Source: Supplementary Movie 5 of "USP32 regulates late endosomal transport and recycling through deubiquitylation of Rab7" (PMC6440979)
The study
The authors use siRNA depletion, live confocal imaging and biochemistry in cultured human cells to test what the deubiquitylating enzyme USP32, which removes ubiquitin from proteins, does in the endosomal system.

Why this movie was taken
It is part of an examination of the trans-Golgi network (TGN) and acidic compartments with and without USP32. Living MelJuSo human melanoma cells stably express TGN46-GFP (green, marks the TGN and membranes derived from it). They were treated with siRNA against USP32 and labelled with Lysotracker DeepRed (magenta, marks acidified compartments). Control cells are in a separate movie. Single panel, both colours overlaid. White dashed lines mark cell boundaries and nuclei as drawn at t = 0; they are drawn-on guides and do not follow later movement. Confocal time-lapse, 5 s per frame, played at 10 frames per second; 100 frames in the file, no printed clock. Scale bar 10 µm.

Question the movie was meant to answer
In cells depleted of USP32, how are TGN46-GFP membranes and acidic compartments arranged, how do they move, and how do they relate to each other over time?

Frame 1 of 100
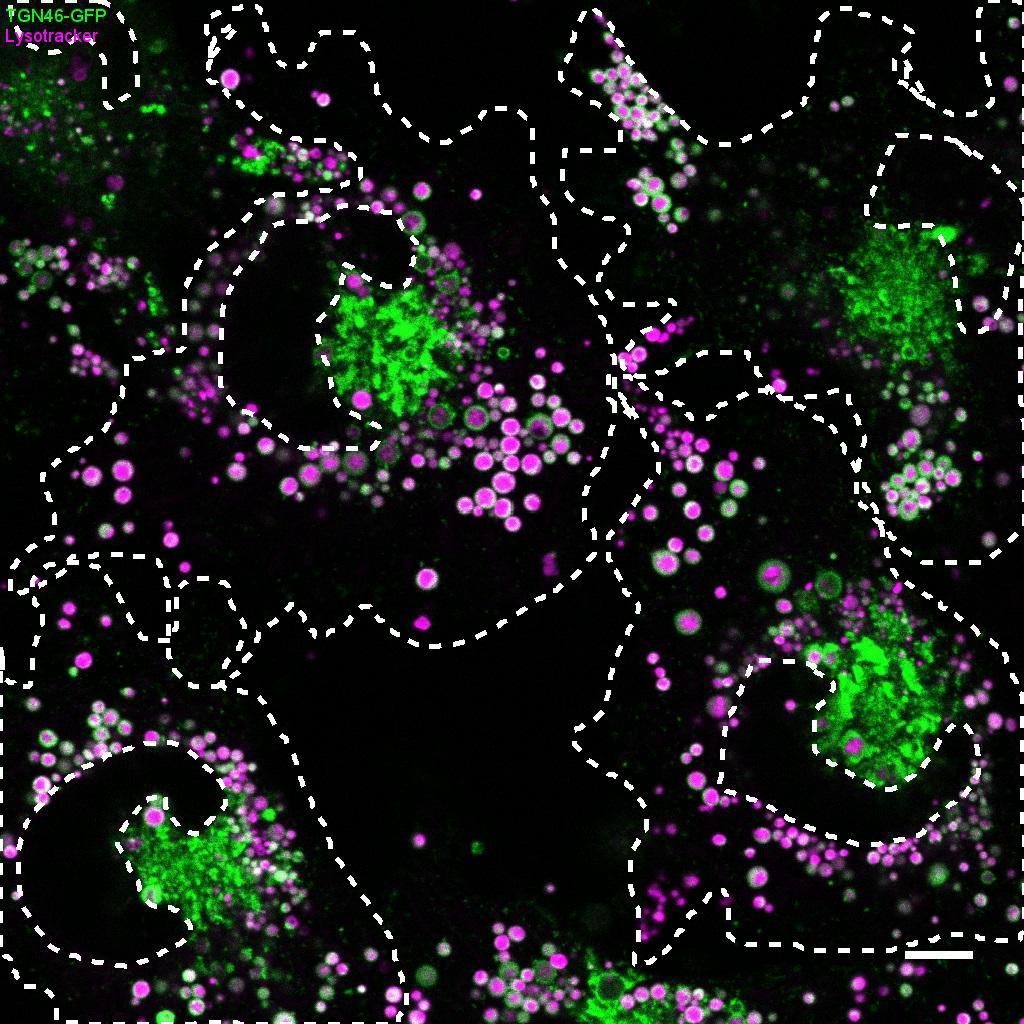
TGN46 is a membrane protein that cycles from the trans-Golgi network to the plasma membrane and back through early endosomes, so its concentration at the TGN is a balance of export and return (PMC10928510). Endosomes acidify through the V-ATPase proton pump as they mature toward lysosomes, and Lysotracker, a weak base, becomes trapped in those acidic lumens. Depleting USP32 tests whether this traffic needs the protein; loss of its deubiquitylating activity is one possible reason if it does.

In these depleted cells the TGN still holds together as one mass beside the nucleus, tucked into its concave side in several cells, where the centrosome probably lies. It is broad, about 300–400 µm² in the three best-imaged cells, against roughly 45–70 µm² in the companion control field. Much TGN46-GFP also lies outside it, rimming round acidic vesicles. About four in five of these carry TGN46 above a fifth of TGN brightness, against about one in six in the control. Most are 1–2 µm across, but about a fifth exceed 2 µm (7% in the control) and the largest reach about 4 µm. A few rings contain little Lysotracker, suggesting weaker acidification. With one field per condition, the pattern fits TGN46 being poorly retrieved from endosomes, but a still frame cannot show movement or exchange.

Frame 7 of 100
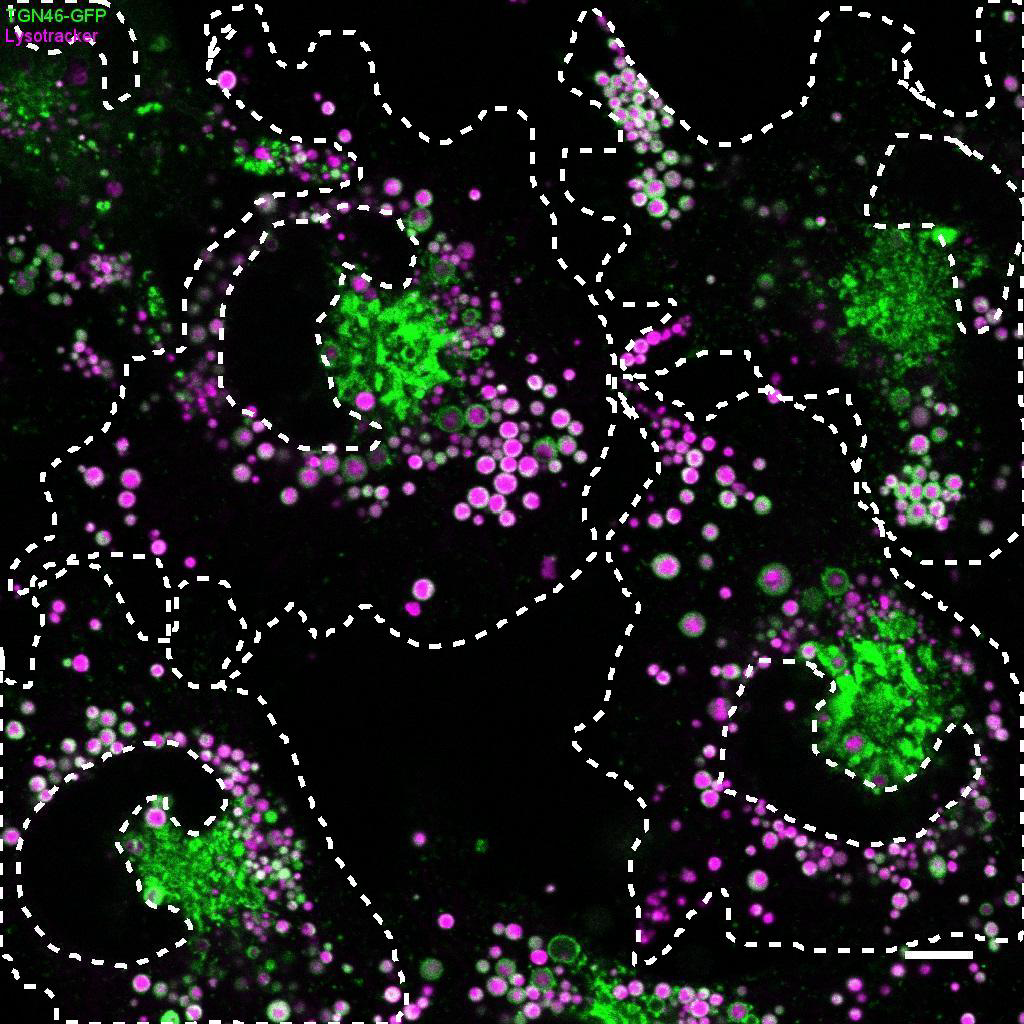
Over these 30 seconds, the TGN stays anchored beside the nucleus while the TGN46-rimmed compartments around it move unequally. Most acidic vesicles shift only a micrometre or two, and packed groups largely keep their company, as if crowded or tethered. The clearest exception is a large ring about 4 µm wide with little Lysotracker, which leaves the edge of the TGN mass in the partly imaged cell along the bottom and travels roughly 8–9 µm outward. Such sustained displacement of so large an organelle suggests microtubule motor pulling, probably by kinesin, though neither motor nor track is labelled. USP32 depletion therefore has not abolished mobility.

Vesicle rims remain TGN46-positive as they move, so this material is carried on the organelle membrane rather than merely overlapping it. In the lower-right cell, rings become visible in and beside the TGN, but passage through the focal plane could explain this as readily as budding or docking. I see no definite fusion or fission.

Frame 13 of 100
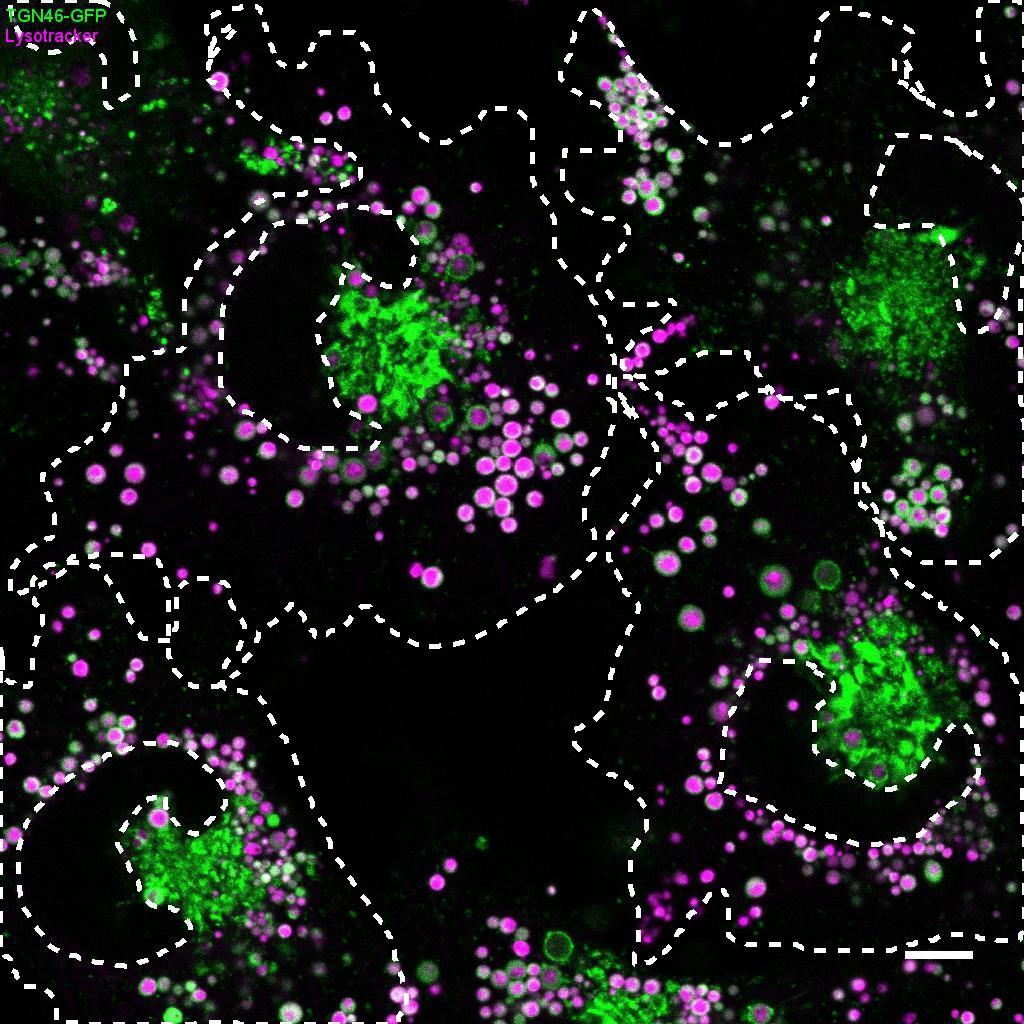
The acidic compartments in these USP32-depleted cells alternate between short moves and long pauses, and most are pausing. The large Lysotracker-poor ring in the bottom cell, which had travelled outward, now shifts about a micrometre in 30 seconds. Stop-and-go behaviour would fit intermittent motor engagement, with crowding, opposing dynein or tethering probably holding it in place. Packed clusters mostly jostle and re-space without dispersing, while scattered vesicles toward the cell edges move a few micrometres. Near the edge of the upper-left cell, a small acidic body passes round a larger acidic vesicle and touches it at about 60 seconds, with both profiles intact.

In the lower-right cell, a ring about 4 µm wide beside the TGN keeps its TGN46 rim while its faint Lysotracker, briefly higher at the last view, falls back to its starting level. That flicker suits a small acidic body crossing the focal plane of a weakly acidic lumen better than a lasting loss of acidity; its equally large neighbour keeps a core several times brighter. Two acidic vesicles embedded in that cell's TGN stay put, so this association is stable on this timescale, although it does not demonstrate membrane exchange. I see no clear fusion or fission.

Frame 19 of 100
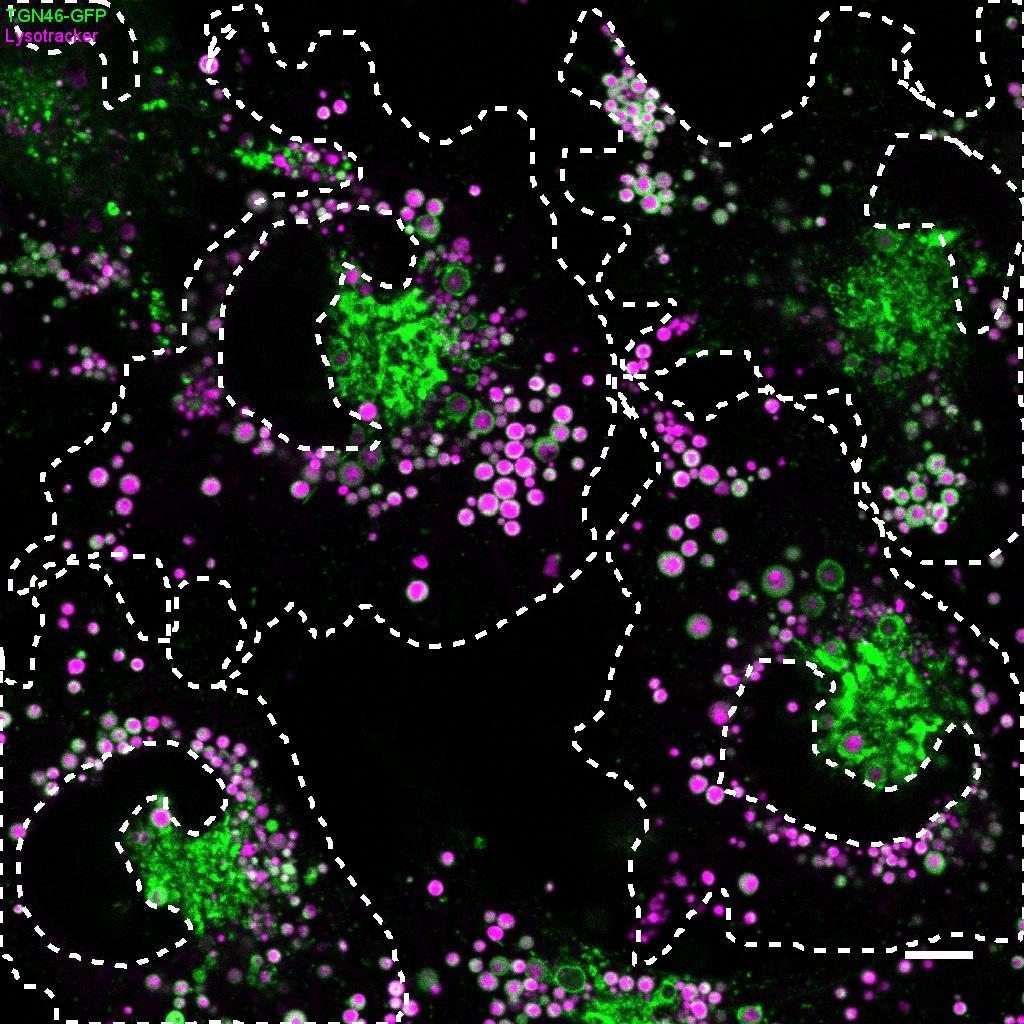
The large Lysotracker-poor ring in the bottom cell reverses, moving roughly 5 µm back toward the TGN after its earlier outward run and pause. Such a return would fit dynein taking over from kinesin on microtubules, and suggests that these swollen organelles remain capable of bidirectional transport without USP32. Elsewhere, isolated acidic vesicles move about 3 µm while the packed clusters keep their company and only rearrange internally.

In the lower-right cell, a new TGN46-bright, Lysotracker-poor ring about 4 µm wide resolves at the TGN's outer edge within the last 10 seconds or so. Building so large an organelle that quickly seems unlikely, so it probably moved into focus. The nearby weakly labelled ring still fluctuates at a low level without filling, as expected of a poorly acidified lumen holding a small acidic body. One acidic vesicle embedded in this TGN dims by about a third at the start of the interval and returns within about 20 seconds to the level it held earlier, without leaving. That favours a brief excursion from the focal plane over new acidification. I see no definite fusion or fission.

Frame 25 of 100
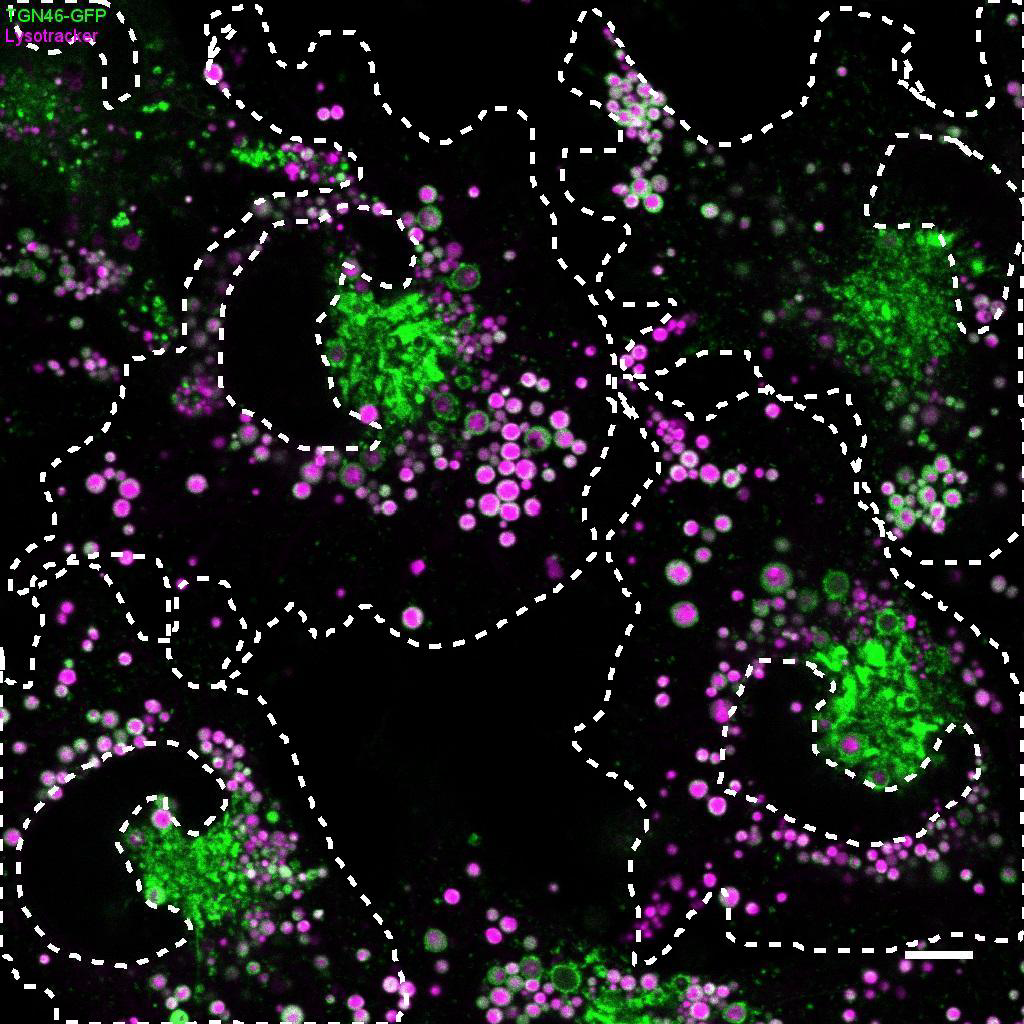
The swollen compartments in these USP32-depleted cells still move independently and slowly, with no sign of a general flow toward or away from the TGN. In the upper-left cell, an acidic vesicle drifts about 4 µm toward the cell edge over 30 seconds while the small acidic body that had touched it barely moves. The two therefore part, so their contact was reversible, and this is not the whole cytoplasm shifting. Its average of roughly 0.13 µm/s is slow beside active lysosome runs, about 0.6 µm/s even for swollen lysosomes in other cells (PMC3908945). It probably blends brief pulls with pauses or opposing motors.

Near that cell's TGN, one TGN46 ring with a Lysotracker-positive lumen shifts about 2 µm outward and another moves a similar distance inward. Both keep rim and lumen signals, so the two labels travel as one organelle. The returning ring in the bottom cell has paused again.

In the lower-right cell, the recently visible ring persists beside the TGN, while the Lysotracker-poor one farther out now looks filled with faint TGN46, probably because the focal plane cuts its cap. No fusion or fission is clear.

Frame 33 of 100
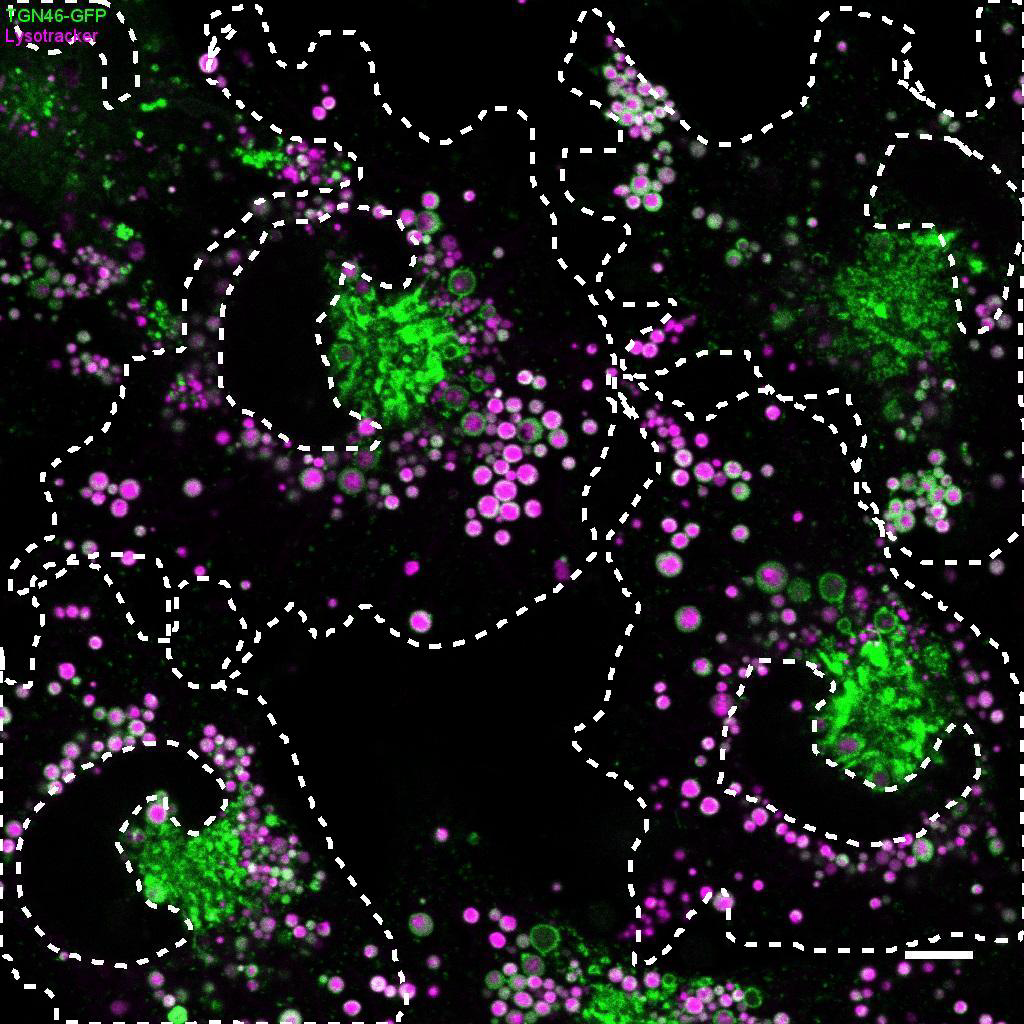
The large TGN46-rimmed, Lysotracker-poor compartment in the bottom cell leaves its pause and runs outward again, covering about 7 µm in 40 seconds in a fairly continuous drift. Having gone out, back and out again, it behaves like cargo carrying opposing motors, probably kinesin and dynein, so USP32 loss has not locked it into one direction. The packed acidic vesicles again re-space without dispersing.

In the lower-right cell, the Lysotracker-poor ring outside the TGN deforms at its membrane. Near 140 seconds a TGN46 bud about 1 µm long projects from its outer side; 5 seconds later it is no longer joined in this plane, and a stubby tail shows on the opposite side. These could be forming carriers or tubules, though scission cannot be told from loss of focus. The outer ring that looked filled is hollow again, supporting the earlier cap explanation.

An acidic vesicle embedded in that TGN loses about 40% of its Lysotracker signal while TGN46 rises slightly across its face, favouring movement through the focal plane over a pH change. A smaller TGN46 ring, roughly 2 µm wide and Lysotracker-poor, becomes distinct at the TGN's outer edge midway through and persists. It could have budded there or arrived from another plane.

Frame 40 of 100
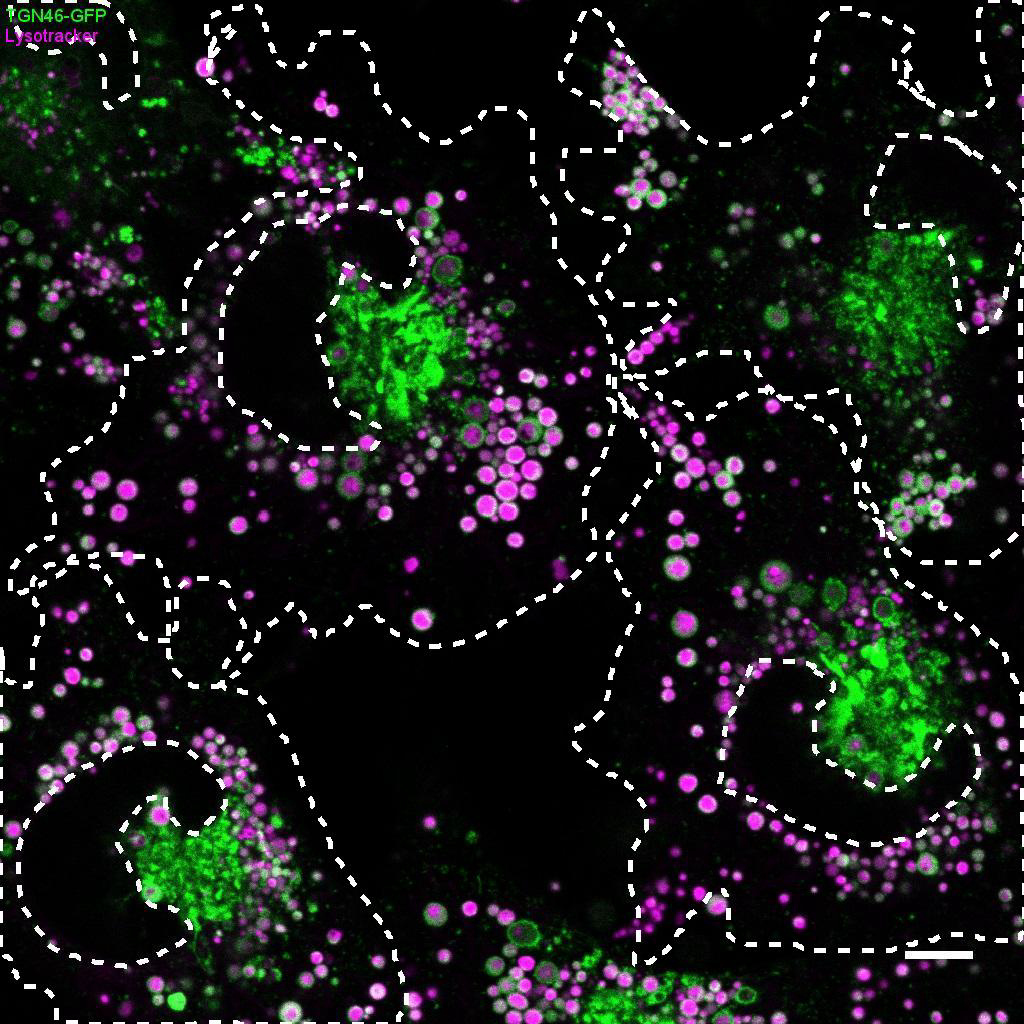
The bottom cell's large Lysotracker-poor compartment continues outward, but covers only about 3 µm in 35 seconds, less than half its previous speed. This slowing fits intermittent motor pulling against drag or an opposing motor. In the upper-left cell, a TGN46 ring beside the nucleus also shifts about 3 µm, while the packed acidic vesicles mostly keep their neighbours.

In the lower-right cell, the small ring I described as persisting at the TGN's outer edge fades from view over about 15–20 seconds. I see no collapse or merger, so it probably left the focal plane, which weakens the case for local budding. A larger ring there blurs midway, then resolves again, and its neighbour becomes slightly elongated, suggesting a deformable membrane under crowding or pulling.

In the lower-left cell, fine TGN46 threads now extend from the TGN away from the nucleus. They may be tubular transport carriers, although no detachment is visible. No acidic vesicle clearly fuses with the TGN.

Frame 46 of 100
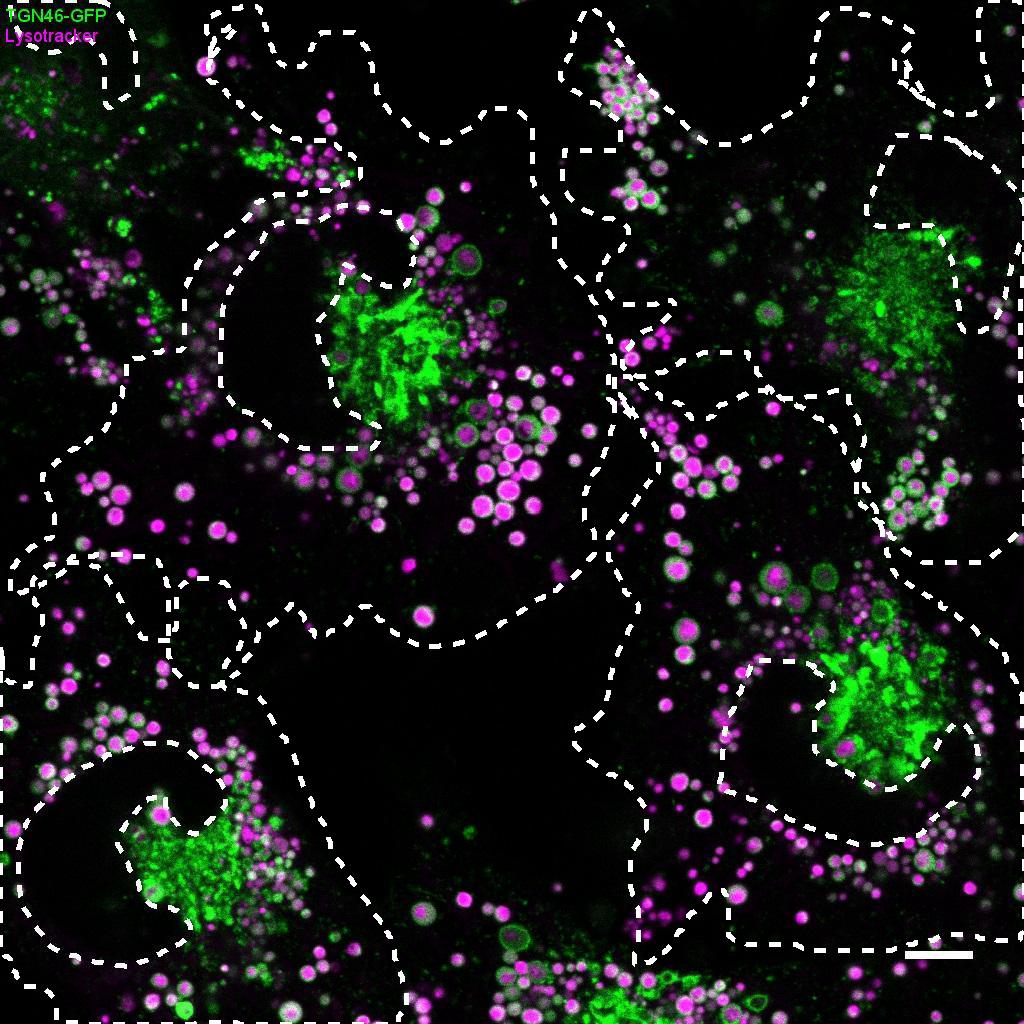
The TGN in the bottom cell sends out a long membrane tubule and takes it back. From about 200 seconds a thin, straight TGN46 thread grows outward from the TGN's margin, reaches about 12 µm by 210–215 seconds, shortens by about 4 µm in the next 5 seconds and is gone at the end. Straightness and speed suggest membrane drawn along a microtubule by a motor, then retraction, though scission of its tip cannot be excluded. The threads in the lower-left cell vanish early in the same interval.

The large compartments keep exchanging brief runs for pauses, each on its own schedule. The bottom cell's Lysotracker-poor ring nearly stalls, moving about 1.5 µm in 30 seconds, while a TGN46 ring with a weakly Lysotracker-positive lumen in the upper-left cell moves roughly 3 µm away from the TGN.

In the lower-right cell, the acidic vesicle embedded in the TGN regains Lysotracker over about 20 seconds as TGN46 across its face falls, which favours return to the focal plane over re-acidification. Nearby, one TGN46 ring shifts about 3 µm away from the TGN and rounds up again, so its earlier elongation was transient. I see no clear fusion.

